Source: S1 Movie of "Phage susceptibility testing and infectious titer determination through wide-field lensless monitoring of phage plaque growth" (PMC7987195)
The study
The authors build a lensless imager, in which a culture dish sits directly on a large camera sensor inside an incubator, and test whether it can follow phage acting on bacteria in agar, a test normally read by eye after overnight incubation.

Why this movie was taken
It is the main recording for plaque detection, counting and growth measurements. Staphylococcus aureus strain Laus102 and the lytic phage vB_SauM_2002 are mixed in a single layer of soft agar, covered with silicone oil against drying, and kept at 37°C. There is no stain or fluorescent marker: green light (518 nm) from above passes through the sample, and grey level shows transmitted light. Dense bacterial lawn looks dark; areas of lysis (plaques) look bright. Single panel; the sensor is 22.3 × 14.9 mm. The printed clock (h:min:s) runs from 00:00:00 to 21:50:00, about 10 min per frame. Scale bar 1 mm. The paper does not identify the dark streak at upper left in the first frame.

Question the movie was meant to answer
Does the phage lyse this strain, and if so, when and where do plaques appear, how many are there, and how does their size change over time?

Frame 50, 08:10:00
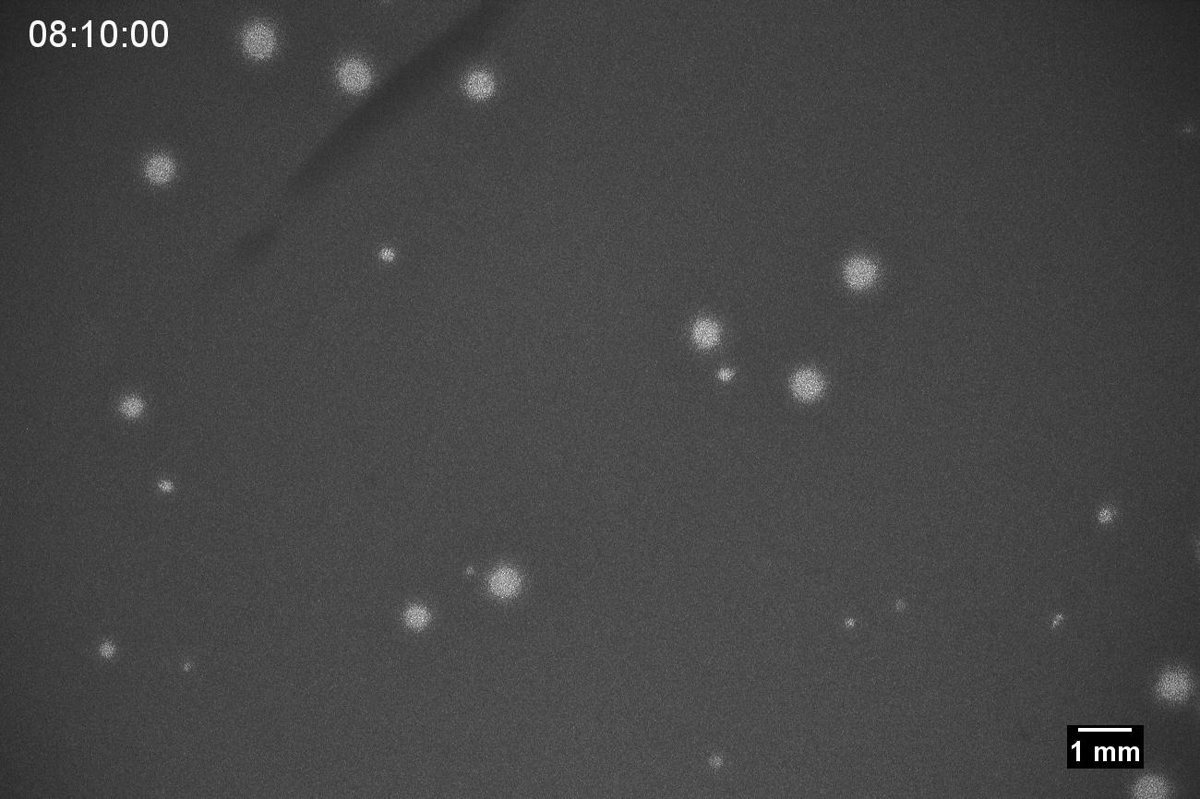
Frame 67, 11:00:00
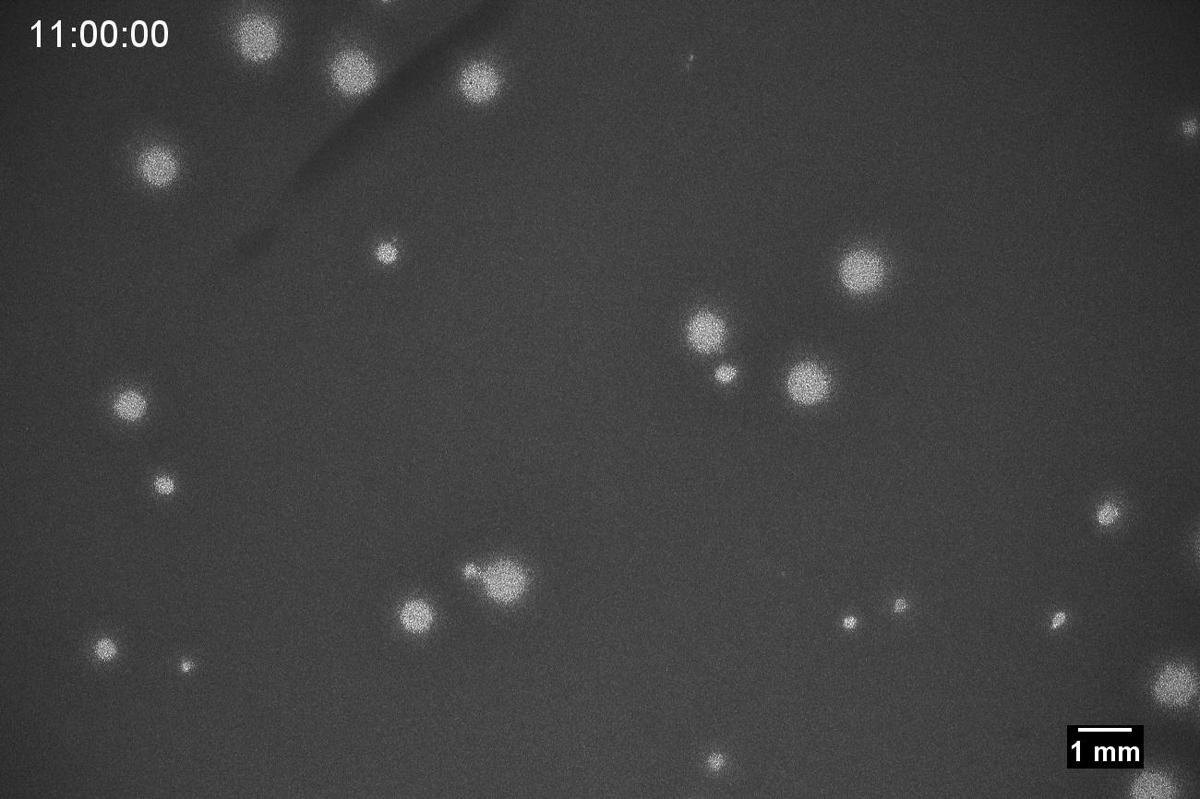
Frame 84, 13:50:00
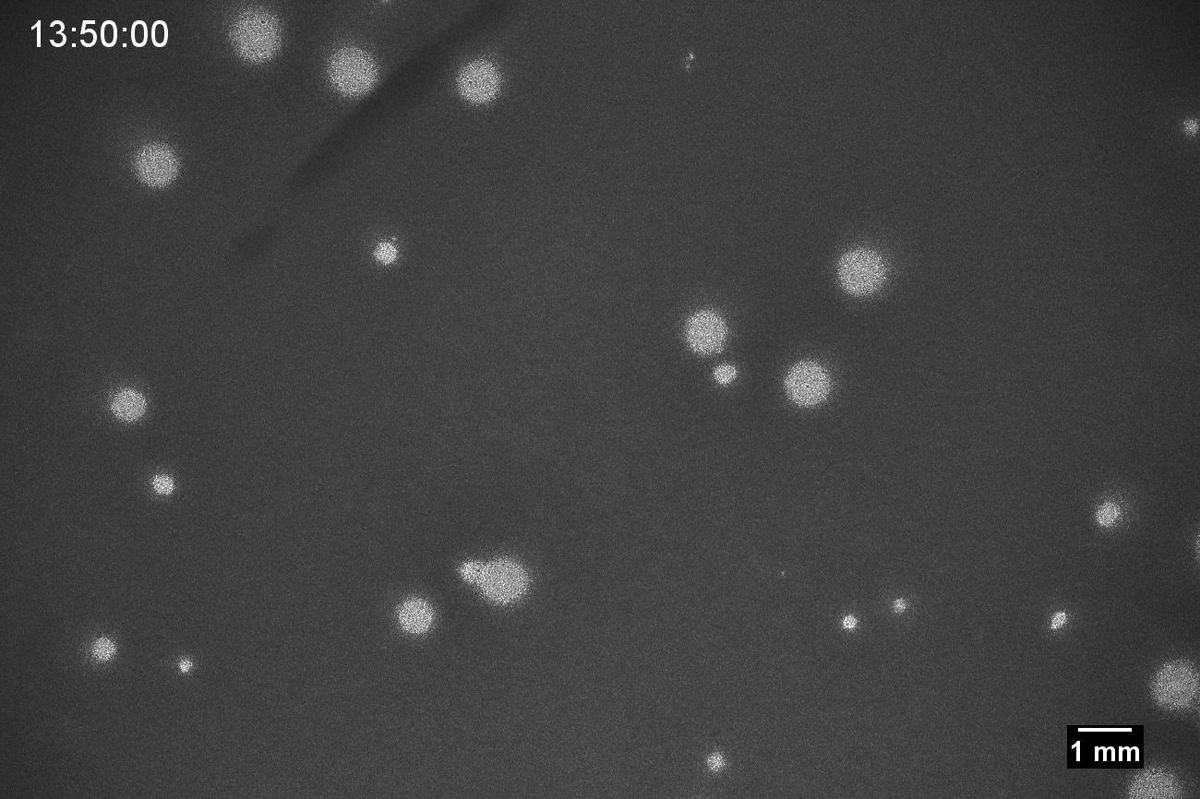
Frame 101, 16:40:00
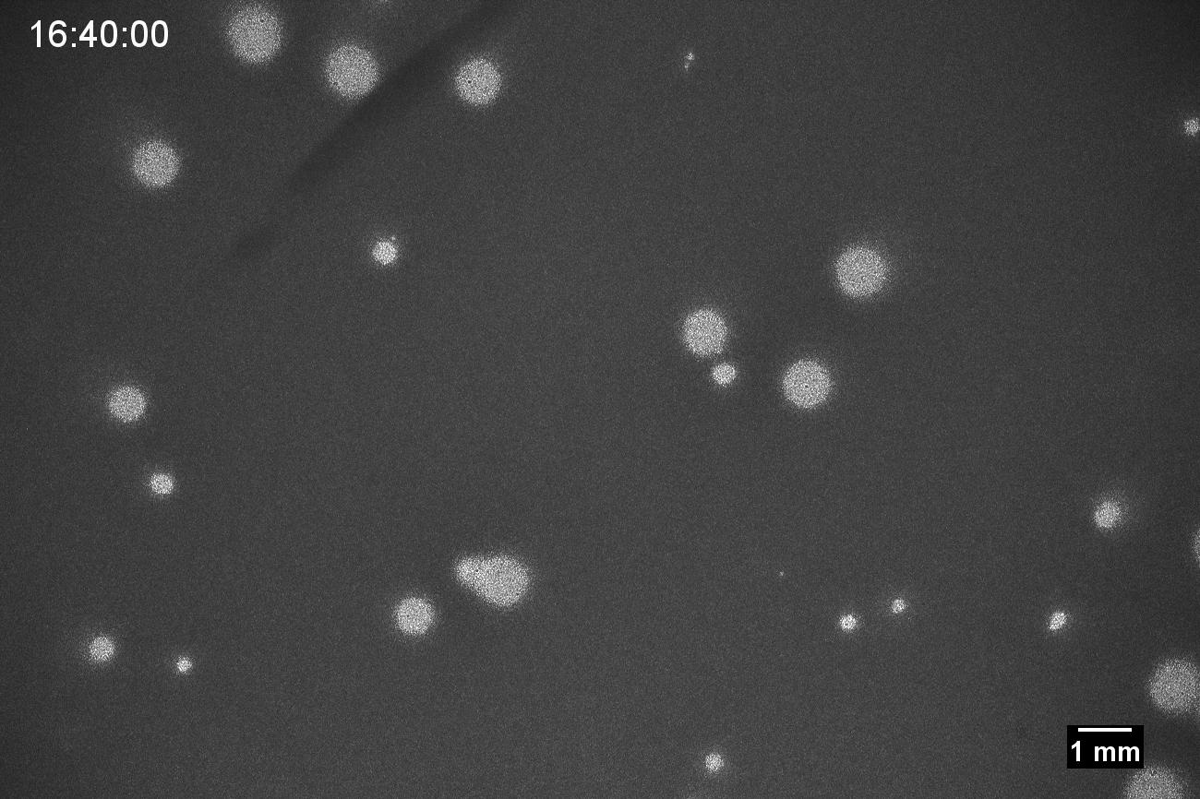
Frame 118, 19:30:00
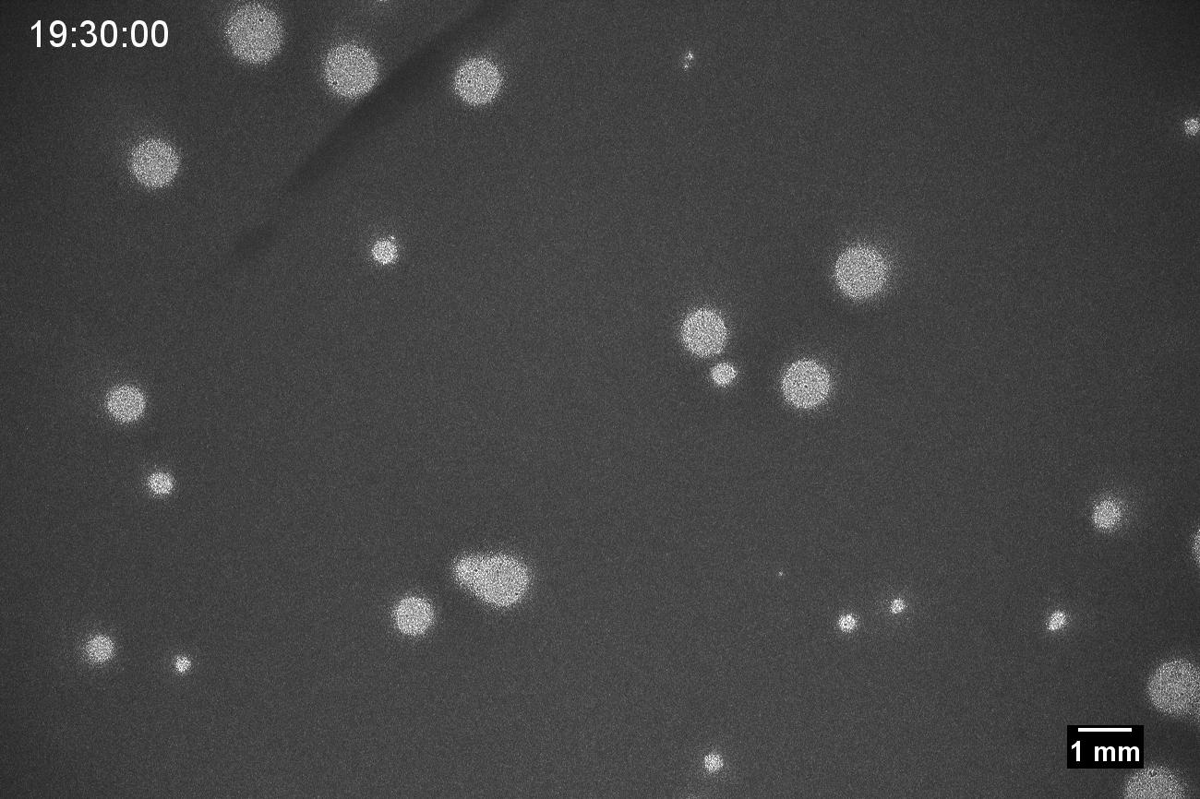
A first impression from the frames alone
A late satellite plaque keeps widening after the lawn stops growing, while isolated small plaques stall. Seen: at about 10:00-11:00 the satellite is a small spot just touching its large neighbour. From 11:00 to 16:40 its lobe roughly doubles in apparent width and the notch fills into a teardrop, while an isolated small plaque of similar starting size to the lower right widens only slightly. The lawn is no longer darkening, so a simple host shutdown should have slowed both alike. Inference: a nearby large plaque may supply a high local dose of phage or endolysin, or lysis may release nutrients that reactivate rim cells. Overlapping blurred halos from two depths could also add up to apparent filling.

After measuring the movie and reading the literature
One small phage plaque kept spreading beside another
In one Staphylococcus lawn, one small late virus clearing touching a big one spread two to three times further than five lone clearings of its size, but two other small clearings beside bigger ones showed no boost, so the cause is untested.

Phage plaques normally slow down when the lawn stops growing. In this Staphylococcus movie the lawn stops darkening at about 11 h, and the source reports that late, small plaques are always the slowest. The first reader pointed to a small late plaque beside a large one that seemed to break that rule.

The observation holds for this one satellite. Its edge facing away from the neighbour moves 136 µm between frames 66 and 126, and its flanks 112 and 133 µm; all five size-matched plaques move only 42-67 µm. Until frame 66 it grew like the others (28.5 µm/h against mostly 22-28; one just-emerging plaque read 45). From frames 66 to 84 it made 20.2 µm/h against 5-12, and from 84 to 129 11.0 against 2.5-4.3. It slows less; it does not speed up, and isolated plaques do not fully stall.

Optics do not explain it. Adding the neighbour's measured halo to a real isolated plaque shifts the outer edge by at most about half a pixel against about seven observed, and gives half of the extra cleared area (350 against 727 px). Drift was removed, and a free circle fit also grows. A second spot in the bridge may help fill the notch but cannot move the far edge.

The cause is untested, and the available checks go against a general rule. Of three small plaques beside a larger one, only this one shows the effect: a tiny spot in another plaque's halo brightens without widening, and satB, 45 px from a large plaque, grows much as isolated ones do, least on the facing side. Isolated plaques of equal starting size also vary: i1109 and i97 gain 109 and 85 µm where i383 and i159 gain 65, and after frame 96 i1109 outpaces the satellite. The far edge is fast where the neighbour's halo is essentially nil. In favour, the divergence begins about when the margins meet, which fits lawn already seeded with phage, infected cells or lysin, an idea proposed for other phages. Chance differences in depth, gel or founding phage are about as likely.

The Klebsiella movie has a similar pair whose lobe stays put, but growth there ends early, so it is not a fair test.

The source leaves confluent plaques out of its growth study, so this pair's growth is unreported. Searches found the mechanism proposed but no measured neighbour effect. I give about one chance in five that the neighbour reading is right and new.

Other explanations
1. Chance variation between plaques (depth in the single agar layer, gel or oxygen differences, founding phage). For: one case; 2 of 3 small neighbours show no effect; i97 and i1109 gain 85-109 µm with no neighbour effect invoked, and i863 and i152 gain 105-112. Against: outside all five size-matched plaques, and the divergence begins about when the margins meet. About 0.4, as likely as the neighbour effect.
2. Several infection sites in the lobe. For: a second bright spot in the bridge near (479,573) from about frame 61. Against: it is on the inner side and cannot move the far edge; the double i1057 did not grow fast. About 0.12, mostly for the notch.
3. Summed blurred halos. Against: adding the neighbour's measured profile to real isolated small plaques, linearly or as optical density, moves the outer edge by at most about 0.5 px against about 7 observed; subtracting the neighbour changes it by at most about 0.25 px; simulated area beyond the large disc at frame 126 is 350 px against 727. For: it explains part of the notch. About 0.04 as the whole cause.
4. Drift. Against: about 3.7 px left, removed; both flanks advance and the free-fit radius grows. About 0.02.
5. Threshold or brightness change. Against: the satellite exceeds the five matched plaques at all three thresholds. About 0.02.

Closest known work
Nearest opened: PMC12692476 (passages). Abedon's comment proposes infected bacteria and diffusing endolysin beyond a plaque's visible edge, driving later enlargement. Same idea; different phages (0524phi7-1, T4), a proposal without measured plaque pairs. It also notes T7 stalling at the border of a T4 plaque, an opposite neighbour effect. Left as new: one measured S. aureus satellite that slowed less than size-matched isolated plaques; the mechanism is not new.
- PMC7987195 (source, opened): slowing and slow late growth reported; the merged pair left out.
- PMC11988461 (opened, passages): Bacillus phage with satellite plaques, multi-day enlargement, and excised plaque gel clearing a mature lawn where purified phage did not; no satellite-against-isolated growth rates in the passages read.
- PMC12510666 (opened, passages): T7 plaques with a fast phase and a slower stationary phase; no neighbour comparison found by keyword.
- PMC3176204 (opened, passages): plaque size limited by stationary phase; no neighbour effect found by keyword.
- PMC2222632 (opened, no keyword match): phage aggregates and a ring beyond plaques, from its abstract only.
- PMC11257392, PMC6832632 (search listing only, a check, not opened): lysis inhibition in T-even phages.

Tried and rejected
- Summed-halo simulation, linear and optical density, with four real small-plaque templates: rejected as the whole cause.
- Drift: corrected with a nearby plaque and checked with free circle fits. satB was corrected with a distant plaque's drift, so its directional values (far side about +4 px, facing side about +1, flanks about +1 and +3) carry about 1 px error; its full-circle measure failed at frame 126 and was not used.
- Second focus in the bridge: seen, on the wrong side for the far edge.
- Two other small neighbours in the main movie: no effect.
- Claim that the satellite outgrows every plaque throughout: rejected, since i1109, i863 and i97 match it after frame 96 and one flank (112 µm) equals i863.
- K. pneumoniae movie: no widening, but growth there ends early; automatic radii of its isolated plaques partly failed (values near 1 px), so only the pair's extent was used.
- Tiny-spot area of 98 px at frame 84: read as threshold leakage into the neighbour and discarded.

